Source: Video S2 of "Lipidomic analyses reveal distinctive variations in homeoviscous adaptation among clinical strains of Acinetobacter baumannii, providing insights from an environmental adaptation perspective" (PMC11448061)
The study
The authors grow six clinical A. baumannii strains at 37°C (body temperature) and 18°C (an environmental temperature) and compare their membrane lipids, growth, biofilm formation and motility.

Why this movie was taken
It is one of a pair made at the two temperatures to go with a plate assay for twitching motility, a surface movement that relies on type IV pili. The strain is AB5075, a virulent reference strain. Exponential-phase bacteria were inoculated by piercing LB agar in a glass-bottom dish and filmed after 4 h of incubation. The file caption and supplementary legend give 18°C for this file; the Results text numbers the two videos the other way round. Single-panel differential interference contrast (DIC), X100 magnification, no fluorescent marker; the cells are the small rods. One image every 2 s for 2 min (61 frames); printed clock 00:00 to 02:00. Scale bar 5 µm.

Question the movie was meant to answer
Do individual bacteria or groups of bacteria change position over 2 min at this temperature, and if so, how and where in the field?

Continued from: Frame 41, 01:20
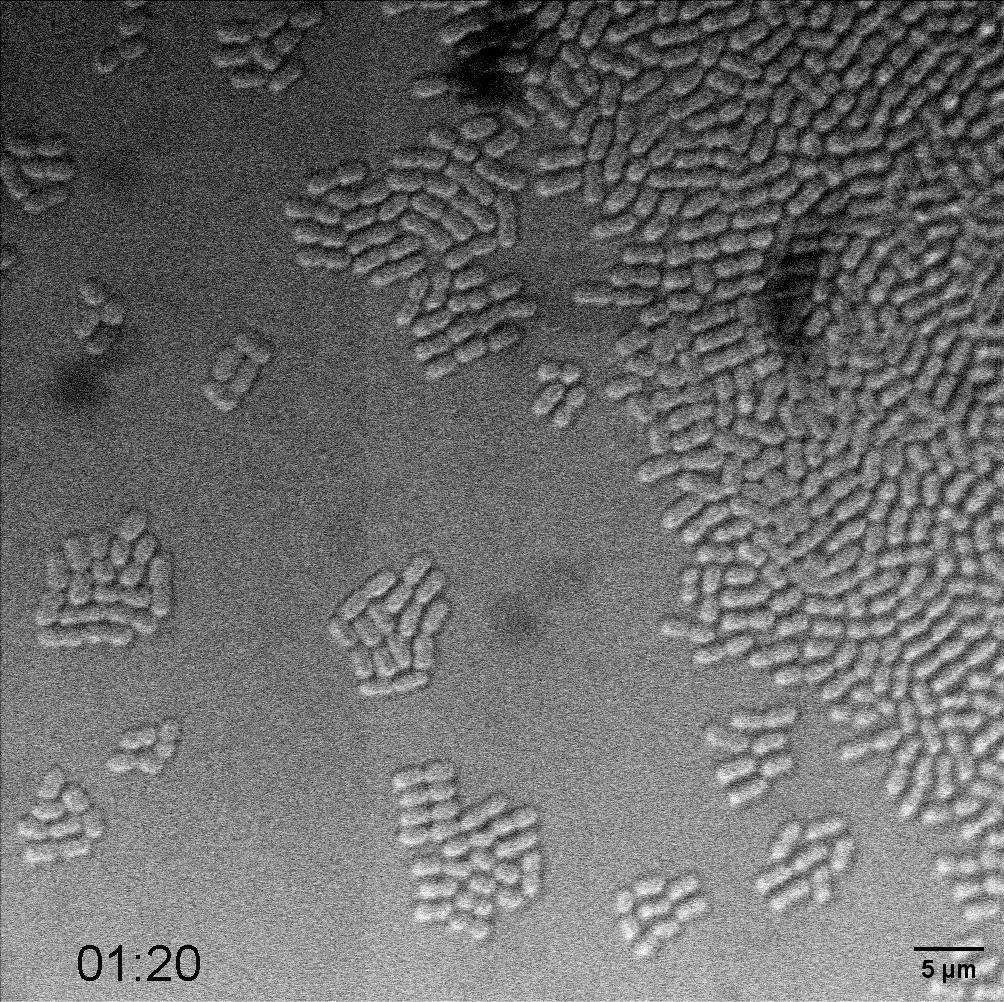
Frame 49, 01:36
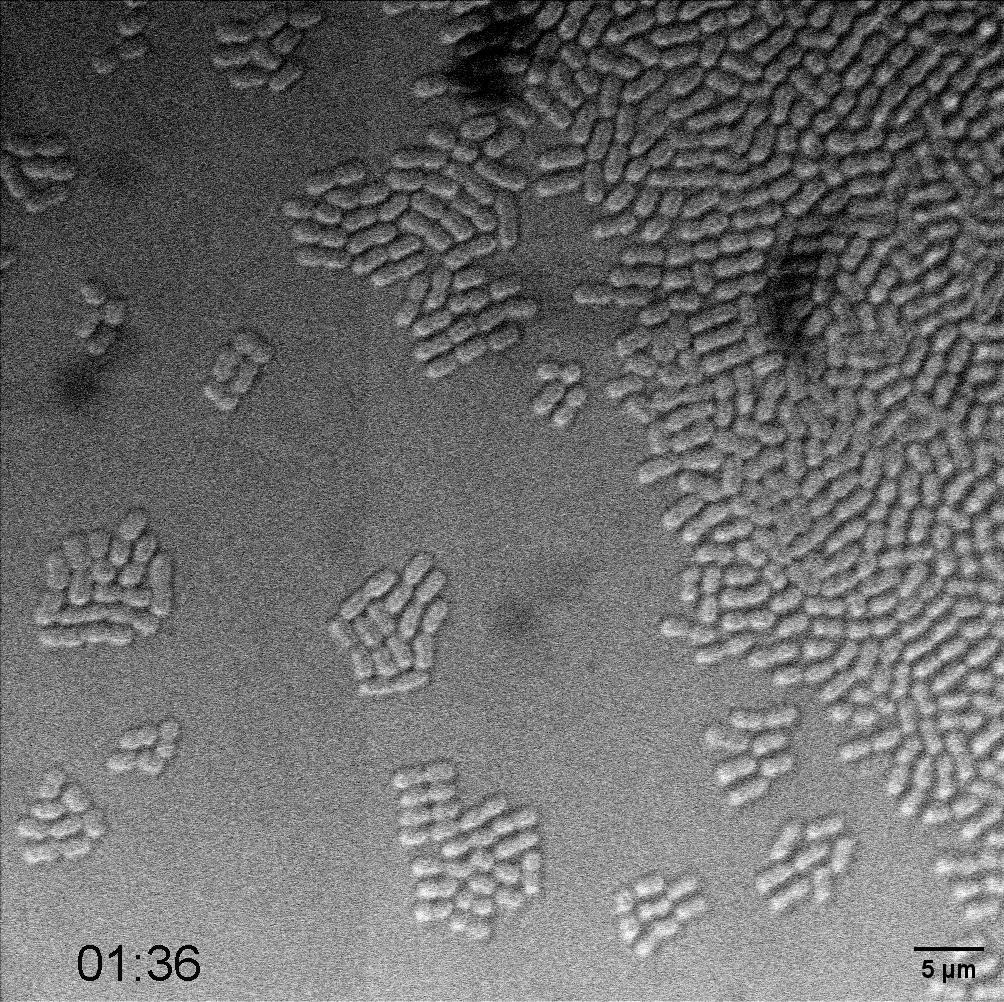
The AB5075 cells show no twitching through 01:36, and the rods with a free end add a little to the case. In *Pseudomonas*, pili pulling from one pole can swing a cell about its attached end without carrying it forward. Here the rods jutting from the sheet's margin and the outer rods of the small clusters keep their angles, so no such pivoting is detected. Their long sides are probably held against glass or gel, which would resist turning. Weak or absent pilus pulling would leave them equally still.

Growth is becoming measurable instead. Most separate groups have spread in area by close to 1%, their rods moving apart from the middle while the distances between groups do not change. The bulge in the sheet's margin has edged about 0.16 µm into open space. Net travel under half a cell width over 96 s averages below about 0.005 µm per second, with no group moving as a unit.

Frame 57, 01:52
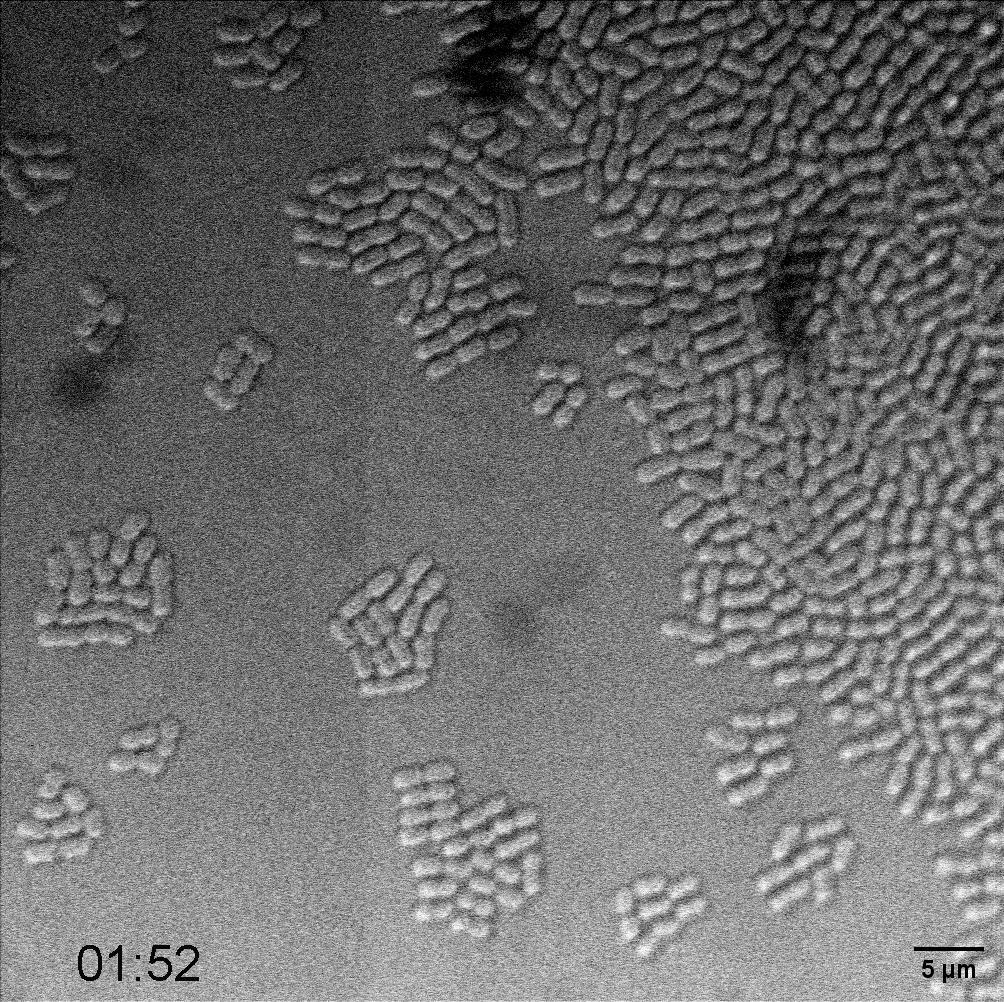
The AB5075 cells stay in their groups through 01:52, so this population is sessile on the two-minute scale except for a slow outward creep. The clusters beside the sheet keep their members and contacts, and the rods jutting from the margin do not pivot. The overlapping cells inside the margin hold their places.

Net travel under about half a cell width in 112 s averages below roughly 0.004 µm per second, or about 15 µm per hour. The creep itself is slower: the outer raft rods and the margin's bulge have moved 0.2–0.25 µm and 0.15–0.2 µm, equivalent to about 6–8 µm per hour. That is far below active twitching in other species, but over the many hours of a plate assay such pushing by growth could add up to measurable spread without any pilus activity. The movie therefore shows no twitching here and now, but cannot say whether the pili are absent, idle or pulling against firm attachment. Separating those would need pilus labelling or a pilus mutant, and attributing the stillness to temperature needs the paired movie.

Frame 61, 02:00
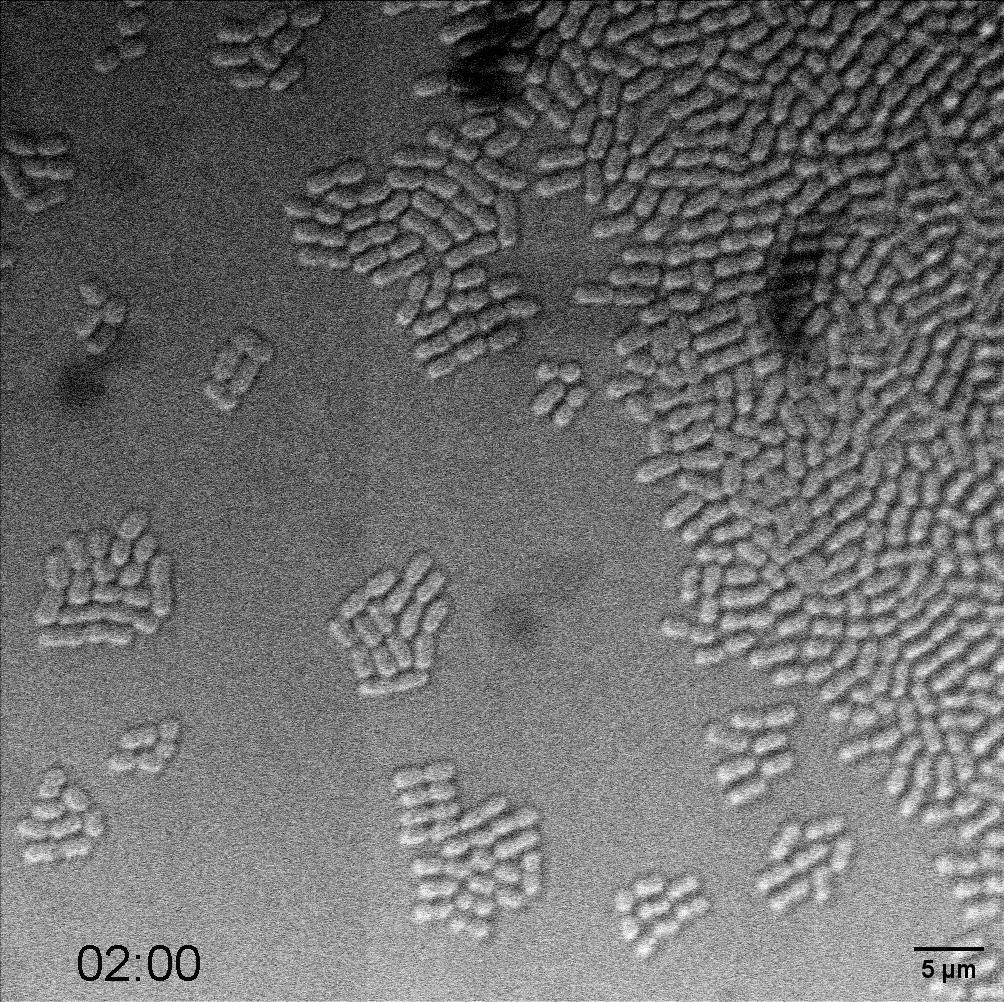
The AB5075 cells finish the two minutes in the groups where they began: no group turns, merges or sheds a cell, and no resolved rod leaves the sheet's margin. What moves does so by less than half a cell width. The outer rods of the large raft and about ten rods of the sheet's margin end roughly 0.26 and 0.19 µm farther out, and one rod inside the sheet has slid about 0.3 µm toward a faint, poorly focused neighbour. All three moved steadily and with adjoining rods following, which fits pushing by growth better than stepwise pilus pulls. The overlapping strip just inside the margin shows no movement above noise.

The separate groups also show the growth itself. On average they spread in area by about 1% per 100 s, which corresponds to a doubling time of very roughly 80–145 min if all growth stays in the plane. That is slow compared with this species at body temperature and fits the 18°C label. It does not settle the labelling, because cells could also grow into the gel or be slowed by crowding.

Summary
*A. baumannii* has no flagella and crosses surfaces by twitching, in which type IV pili extend, attach and retract to pull the cell. Pili are invisible in DIC, so displacement was the only readout. At 00:00 the AB5075 cells form a dense sheet, mostly one layer deep, and separate groups of a few to several dozen rods under agar. From 00:02 to 02:00 no resolved rod leaves its group, swaps neighbours or travels as much as half a cell width. By 00:32 free cells would have diffused by micrometres, so these are probably held by glass, gel or both. From about 00:48 a slow creep can be measured: the outer rods of the largest raft and a bulge of about ten rods in the sheet's margin edge outward, reaching roughly 0.26 and 0.19 µm by the end. Most separate groups spread in area by about 1% per 100 s. This steady, shared movement is probably cells elongating and pushing one another, with a doubling time of very roughly 80–145 min. The overlapping strip inside the margin shows nothing beyond noise.

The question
By twitching, no: neither individual bacteria nor whole groups travel over two minutes. Comparing 00:00 with 02:00 shows this best, because the free-standing groups keep their members and arrangement. Frames 00:12, 00:48 and 01:20 show no excursions in between. Small displacements do occur: about one resolved cell in thirteen shifts by more than 0.1 µm in 100 s, mainly at the edge of the large raft and along parts of the sheet's margin, and the largest is about 0.3 µm. They are slow, steady and mostly outward, as growth would produce. In the paired movie, labelled 37°C, many rods change places by micrometres in the same time, so twitching-scale movement is readily seen there. That supports a difference between the two conditions, but with one field each it remains suggestive. It does not show why these cells are still: pili could be absent, idle or pulling against firm attachment. Slow growth fits the 18°C label without proving it.

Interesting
First, several groups hold about 20 or more cells after 4 h. At the measured pace, 4 h allows only about two or three doublings, or roughly three to eight cells per founder. Such groups were therefore probably deposited as clumps, or grew faster earlier, perhaps in a warmer dish. Confidence is moderate; filming from inoculation with logged temperature would tell.

Second, the sheet expands less than the free groups, about 0.3–0.4% per 100 s, and mostly gives way at a few places on its margin. Growth there may be held back by friction or diverted upward; the blurred, overlapping cells inside the margin could be an early second layer, as in *E. coli* colonies under agarose (PMC4208374). The difference is measured; the cause is a guess. Confocal stacks of membrane-stained cells over hours, under gels of different stiffness, could separate these.

Third, rods in some small groups are separated by steady gaps. Capsule or other extracellular material could act as a spacer, or cells may have parted after division. The gaps are clear; a capsule role is a guess. Capsule staining and a capsule-deficient mutant would test it.

